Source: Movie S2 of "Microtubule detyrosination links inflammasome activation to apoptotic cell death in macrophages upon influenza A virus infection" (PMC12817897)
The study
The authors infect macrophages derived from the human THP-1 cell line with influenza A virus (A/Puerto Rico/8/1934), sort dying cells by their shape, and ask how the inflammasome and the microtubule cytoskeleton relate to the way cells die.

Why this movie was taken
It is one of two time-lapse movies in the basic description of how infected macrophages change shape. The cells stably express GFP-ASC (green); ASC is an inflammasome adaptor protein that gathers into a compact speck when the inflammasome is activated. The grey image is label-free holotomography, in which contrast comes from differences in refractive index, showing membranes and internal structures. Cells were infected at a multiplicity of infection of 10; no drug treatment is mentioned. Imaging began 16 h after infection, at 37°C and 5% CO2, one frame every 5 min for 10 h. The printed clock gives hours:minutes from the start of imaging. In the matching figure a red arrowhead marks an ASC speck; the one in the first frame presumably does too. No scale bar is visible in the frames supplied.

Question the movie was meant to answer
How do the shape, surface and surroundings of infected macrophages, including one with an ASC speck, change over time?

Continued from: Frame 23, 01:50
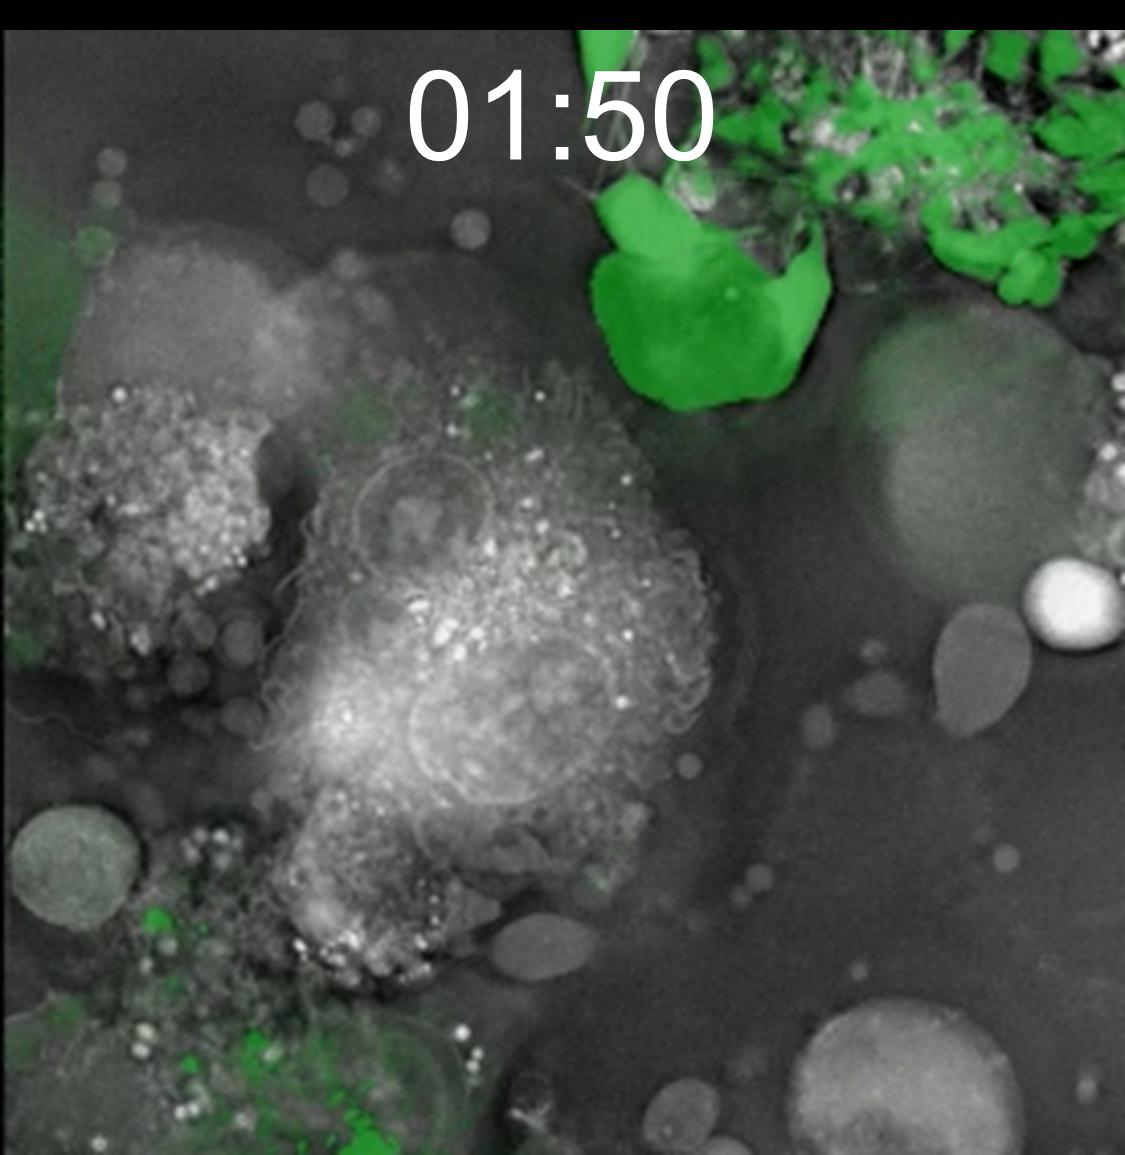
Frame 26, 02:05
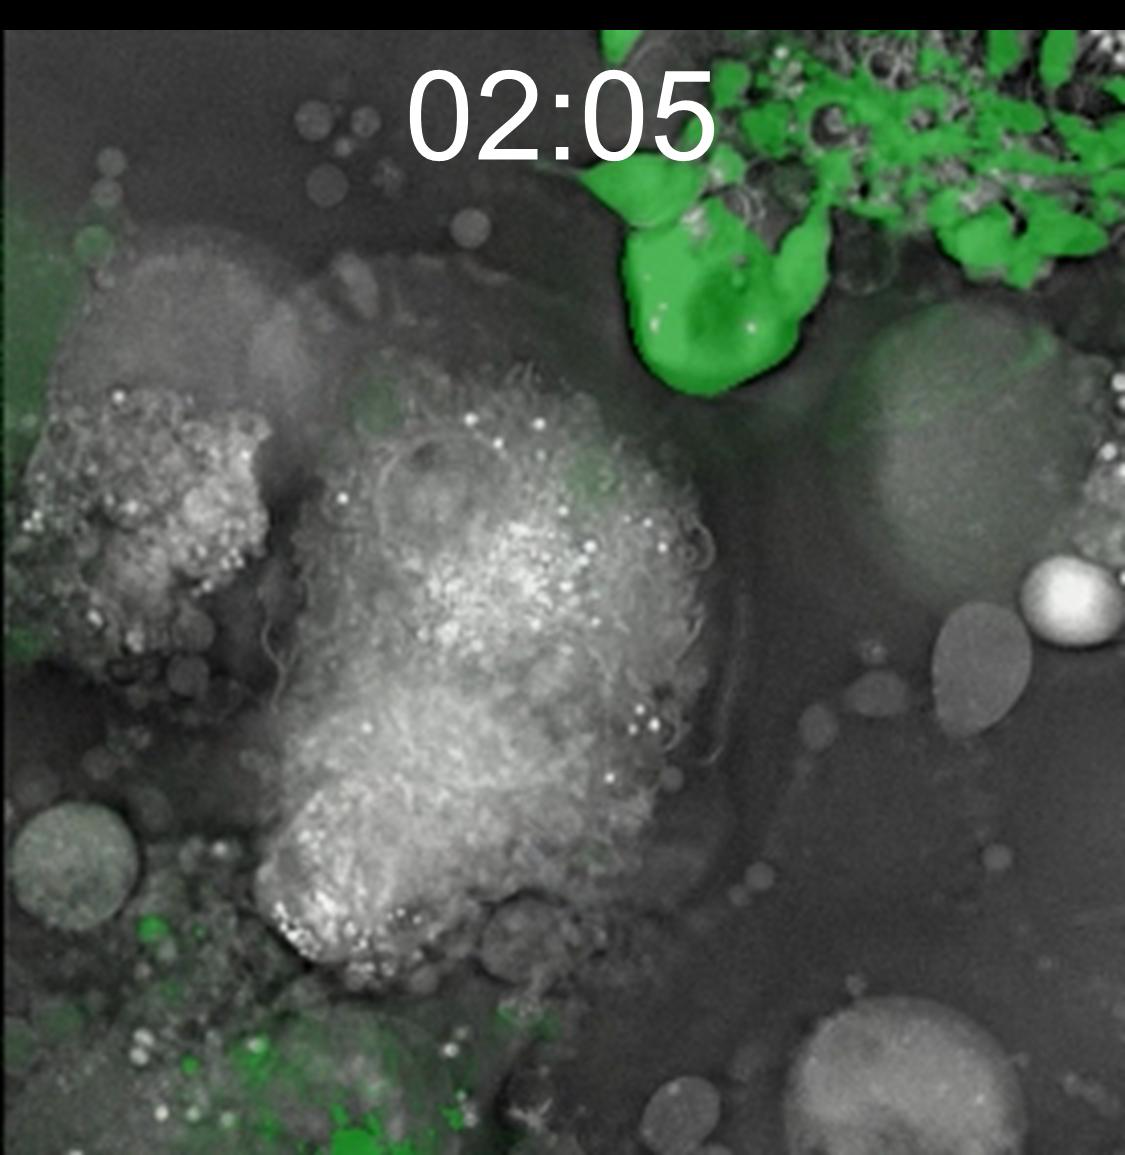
The marked macrophage appears to be advancing over, or merging its outline with, the granular body at its lower edge. A boundary separates them through 01:55; at 02:00 a tongue of bright, granular cytoplasm spans part of the gap, and by 02:05 the two look continuous. Active spreading or early engulfment would explain this, but overlap or a lobe of the same cell is possible. Thin curved edges now show above and beside the margin, so my slack-membrane reading was probably too narrow: some folds may be actin-driven ruffles on a thin lamella. The lower nuclear rim fades, probably under the overlying material. An ASC-carrying vesicle shifts along its upper side, mostly between 01:55 and 02:00, carried by the surface or passively displaced.

The ASC-rich neighbour's largest bleb narrows and rounds again at its tip while staying joined to its lobes. Cortical contraction or fluid returning to the cell body could do this. The lobes keep a high refractive index, so their contents have not escaped wholesale.

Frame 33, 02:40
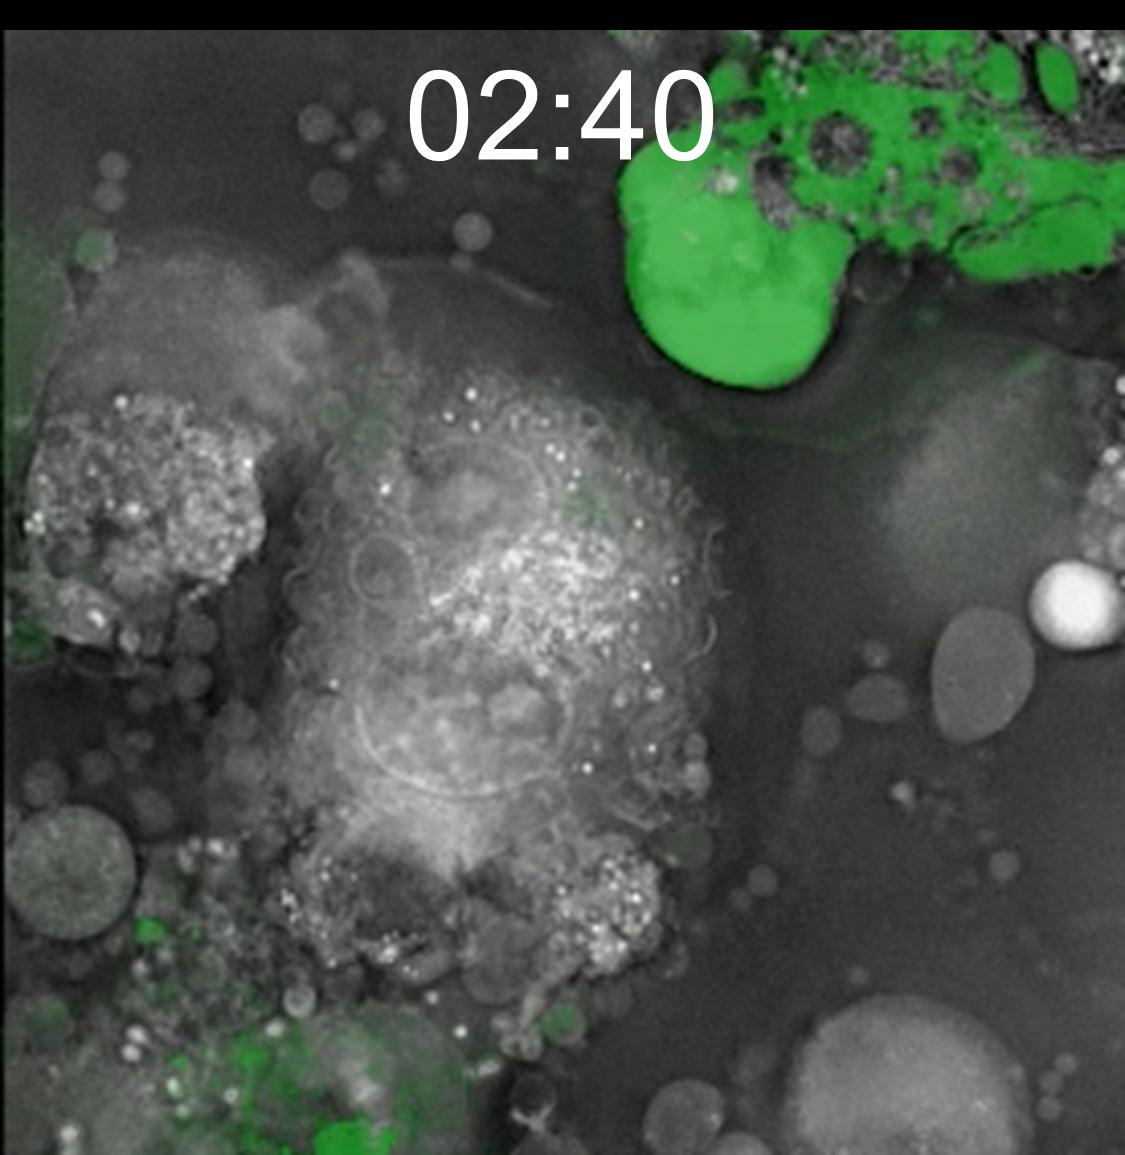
The ASC-rich neighbour partly reverses its apparent fragmentation. The pointed side lobes on its largest bleb round up by 02:20 and then blend into its outline. By 02:30 the separate lobes behind it form a broad, nearly continuous body with round, ASC-poor spaces, and the bleb is smooth and wider by 02:40. Falling contractility with fluid influx could re-inflate connected lobes, and the spaces may be vacuoles. Lobes pressed together under a signal at its ceiling would look the same, so true merging is not shown. Either way the lobes were probably never free apoptotic bodies. Refractive index stays high, so gross rupture is still unlikely.

The marked macrophage withdraws from the granular body beneath it: from 02:10 its bright cytoplasm recedes, leaving a narrow neck by 02:40, so my engulfment suggestion now looks unlikely. The exposed body has a low-index centre rimmed by granules, perhaps a vacuole or emptied cytoplasm. A second granular cluster gathers beside it after 02:30, of uncertain origin. The macrophage's lower nucleus keeps a smooth rim and large nucleolus, and a smaller rimmed compartment beside the upper nucleus is crisp by 02:40, perhaps a nuclear lobe or micronucleus. Its margin still ripples, so it remains structurally intact.

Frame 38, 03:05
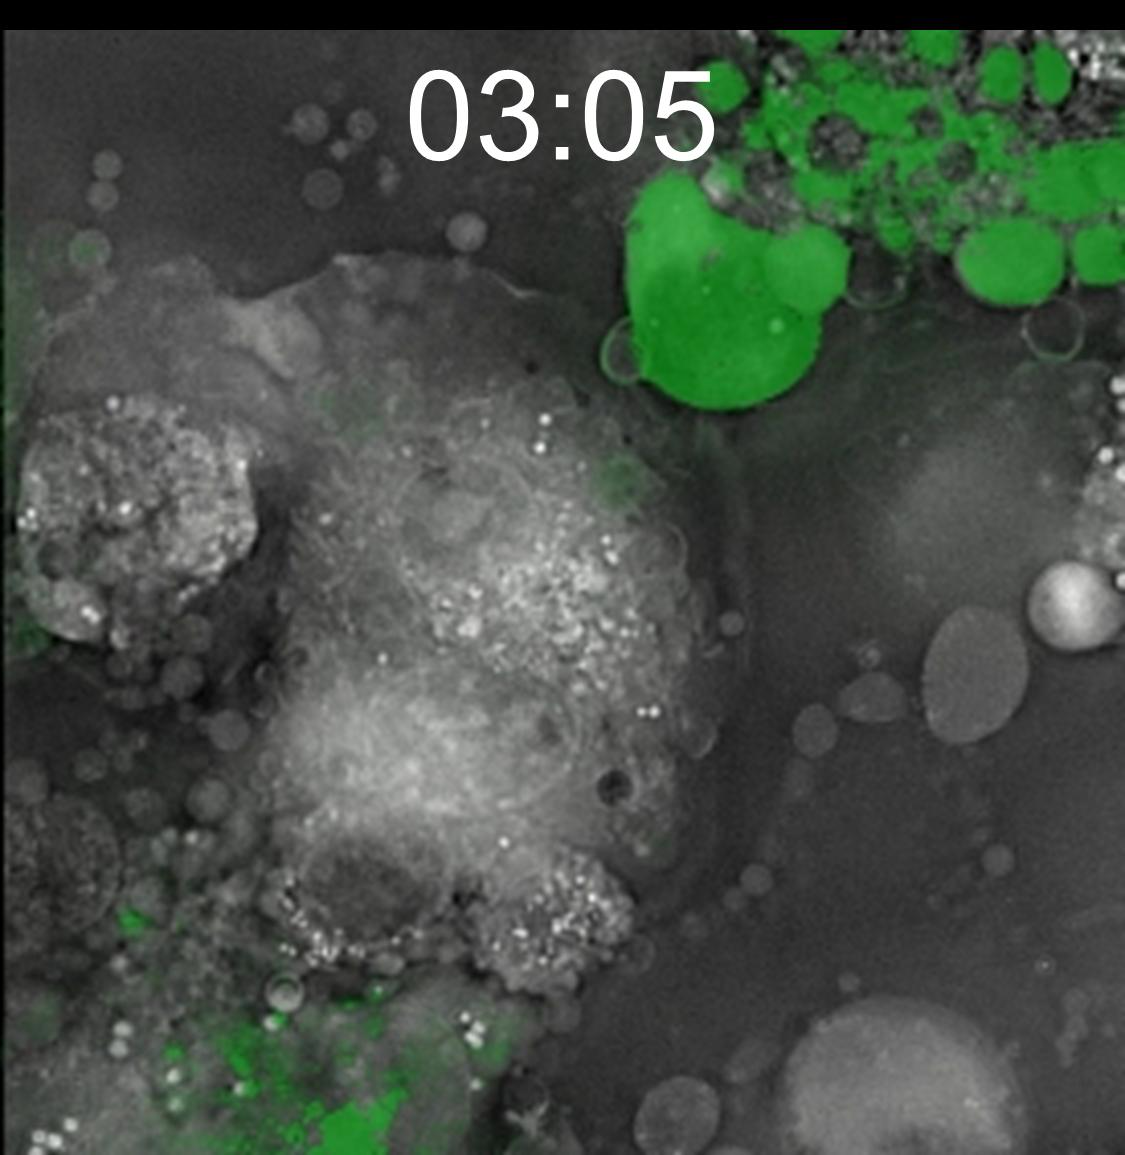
The ASC-rich neighbour is probably losing or diluting its cytosol. Its largest bleb drops in refractive index, mostly between 02:40 and 02:50, without clear swelling, which favours escape of proteins and solutes over simple water uptake. From 02:45 the same side lobes stand out again, so they had probably kept their own boundaries instead of merging, while the flattened lobe farther along the cell rounds into separate blebs by 02:55. Thin-rimmed, nearly empty vesicles appear next to both, probably ghosts of leaky or shed membrane. GFP-ASC still fills the blebs, but that signal is at its display ceiling and does not show a sealed membrane.

A pale, weakly ASC-carrying sphere below the marked macrophage abruptly loses contrast between 03:00 and 03:05, leaving a darker, grainy outline, most simply by rupture.

The marked macrophage stays whole, but a round, low-index compartment appears near its lower margin by 02:45 and is still there at 03:05, while others come and go near its edge; they are probably fluid-filled vacuoles or macropinosomes. Its nuclear rims stay sharp until 03:00, so their later fading is probably focus. Beneath it, the newer granular cluster rounds into a compact body.

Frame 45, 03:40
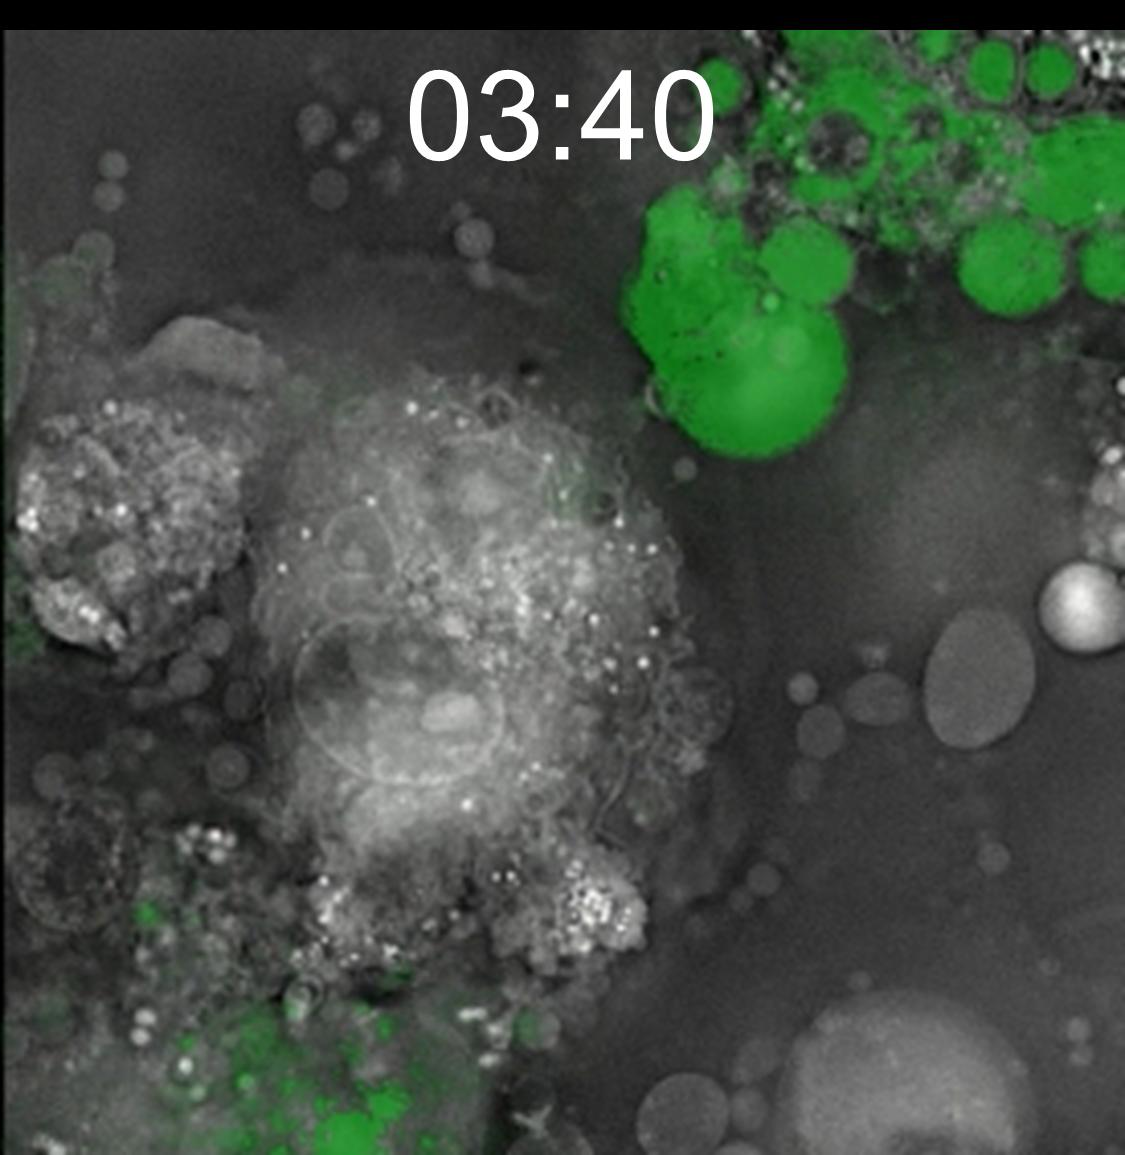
The marked macrophage still appears to be running active membrane traffic, more than three and a half hours after its speck was first seen. Its low-index vacuole is gone by 03:15, another shows at the opposite side at 03:10, and one near there at 03:30 is lost within five minutes. These are probably short-lived macropinosomes, though focus could hide some. The margin keeps remodelling its fine folds inside a thin, spread lamella. The lower nucleus keeps a smooth envelope and large nucleolus. The smaller rimmed compartment near the upper nucleus, already crisp at 02:40, encloses a dense, nucleolus-like body by 03:25, and a still smaller rimmed one lies below it by 03:40, so these are probably nuclear lobes or micronuclei. The low-index zone inside the lower nucleus could be rearranged chromatin or less overlying cytoplasm.

In the ASC-rich neighbour, the largest bleb inflates into a sphere at its far end as its base shrinks and roughens, suggesting that cytosol flows outward. ASC-poor dots appear in the base, probably vesicles. Beneath the macrophage, the granule-rimmed body loses its clear, rounded centre by 03:40, perhaps through collapse.

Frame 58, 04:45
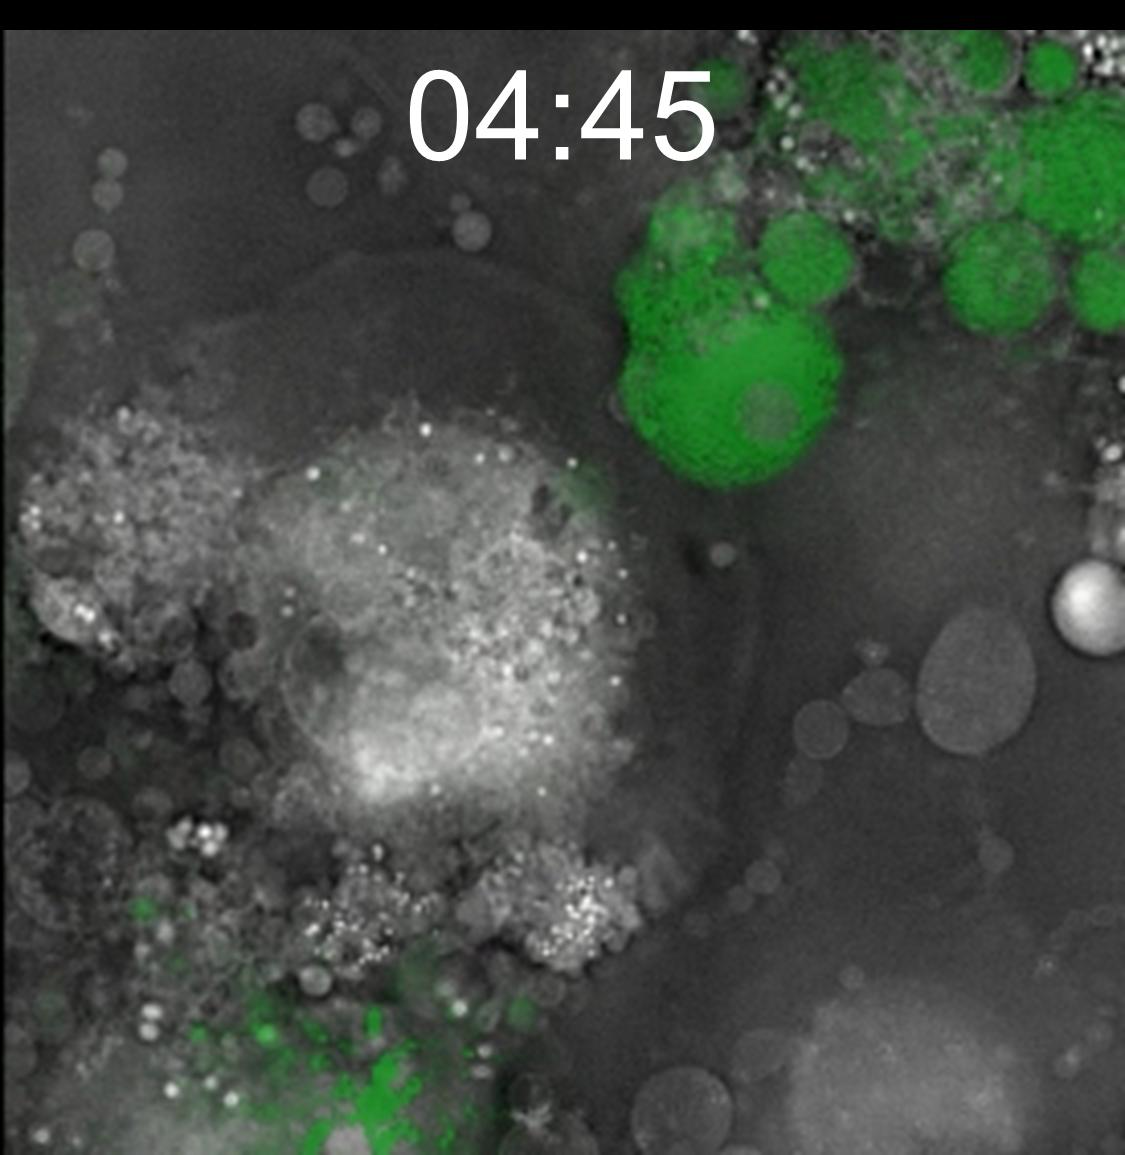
The marked macrophage is drawing its dense cell body inward while keeping a broad, thin lamella. The organelle-rich body becomes rounder and its folded margin smooths after 04:10, yet a faint curved edge still lies well beyond it. Centripetal actomyosin contraction or lost adhesion beneath the body would explain this; collapse would not, since the body stays dense.

The upper nucleus and small rimmed compartments between the nuclei are crisp at 04:00 to 04:10, supporting nuclear lobes or micronuclei in a multinucleate cell. Their later fading fits a thickening body or focus better than envelope breakdown. One low-index vacuole is gone within ten minutes, but a cluster beside the upper ASC-carrying vesicle lasts from 04:10, so not all are short-lived.

In the ASC-rich neighbour, the largest bleb extends slightly and a round, ASC-poor inclusion shifts position within or over it, suggesting fluid, poorly structured cytoplasm. ASC weakens in its granular body, through leakage, bleaching or focus. The granular neighbour touching the macrophage loses its sharp margin and the flat lobe above it, possibly by disintegration.

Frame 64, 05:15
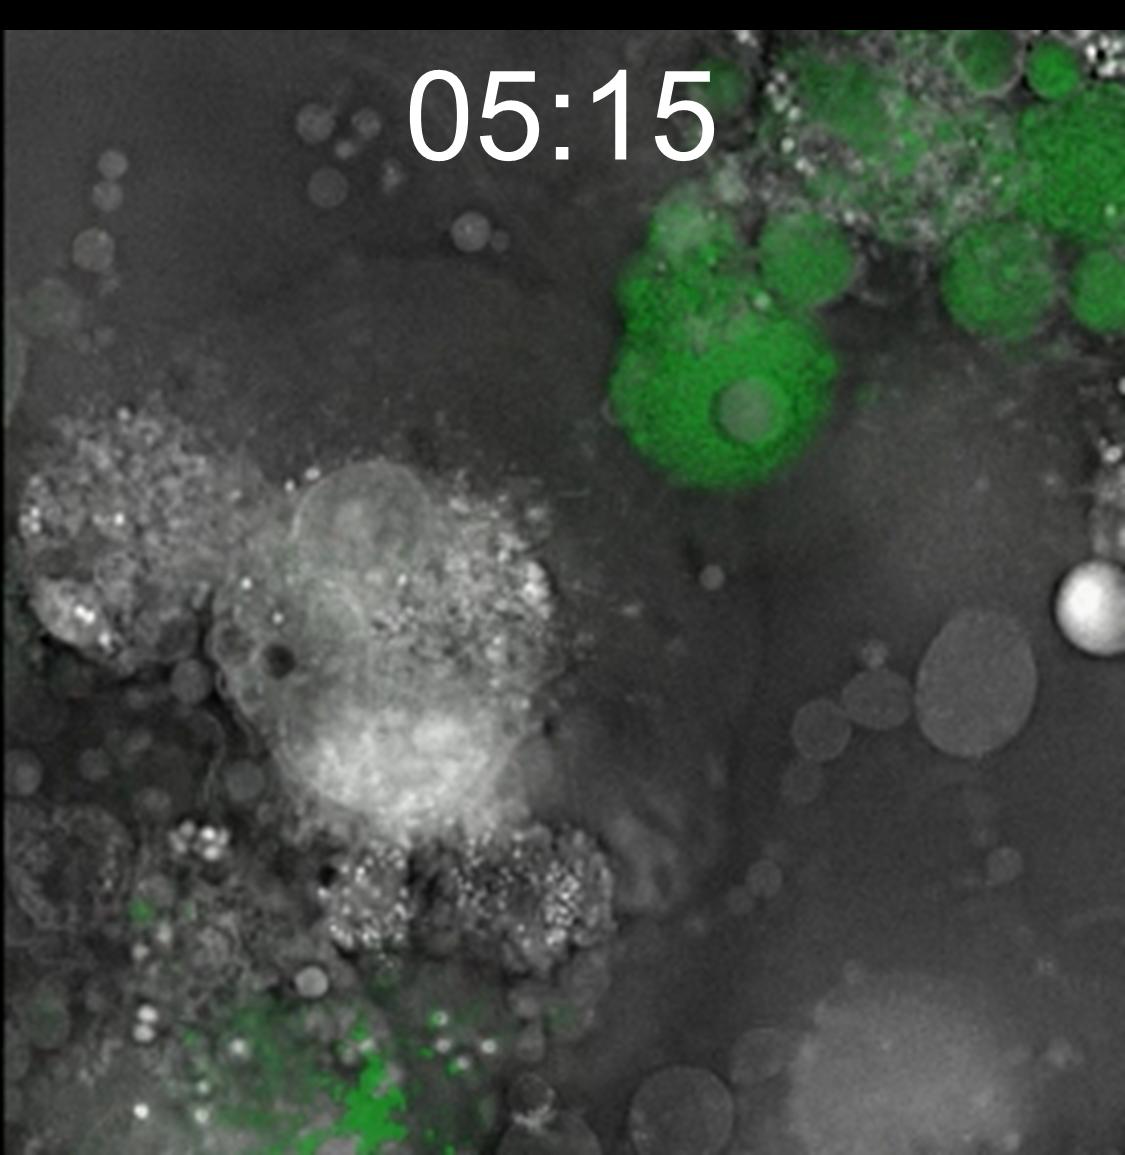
The marked macrophage is now pulling in more strongly: its far edge draws back steadily, while the side facing the granular neighbour spreads slightly, so the dense body both compacts and shifts toward that neighbour. Actomyosin contraction with uneven adhesion would do this. The curved edge of the thin lamella does not follow: it stays in the same place through 05:15, so the organelle-rich body is withdrawing from a sheet that remains stuck to the substrate. Short threads and particles now lie outside the retreating margin, within that outline, probably retraction fibres and remnants. Parallel folds near the lower granular bodies may be the lamella wrinkling as tension changes.

Both nuclei keep smooth rims, the upper now lying at the cell edge, so contraction has not brought nuclear fragmentation. Two vacuoles on the neighbour-facing side, clear from 04:50, last at least 25 minutes.

In the ASC-rich neighbour, the bleb's inclusion drifts outward and back, supporting fluid contents if it lies inside, while the GFP-ASC signal becomes fainter and grainier, through leakage, bleaching or focus.

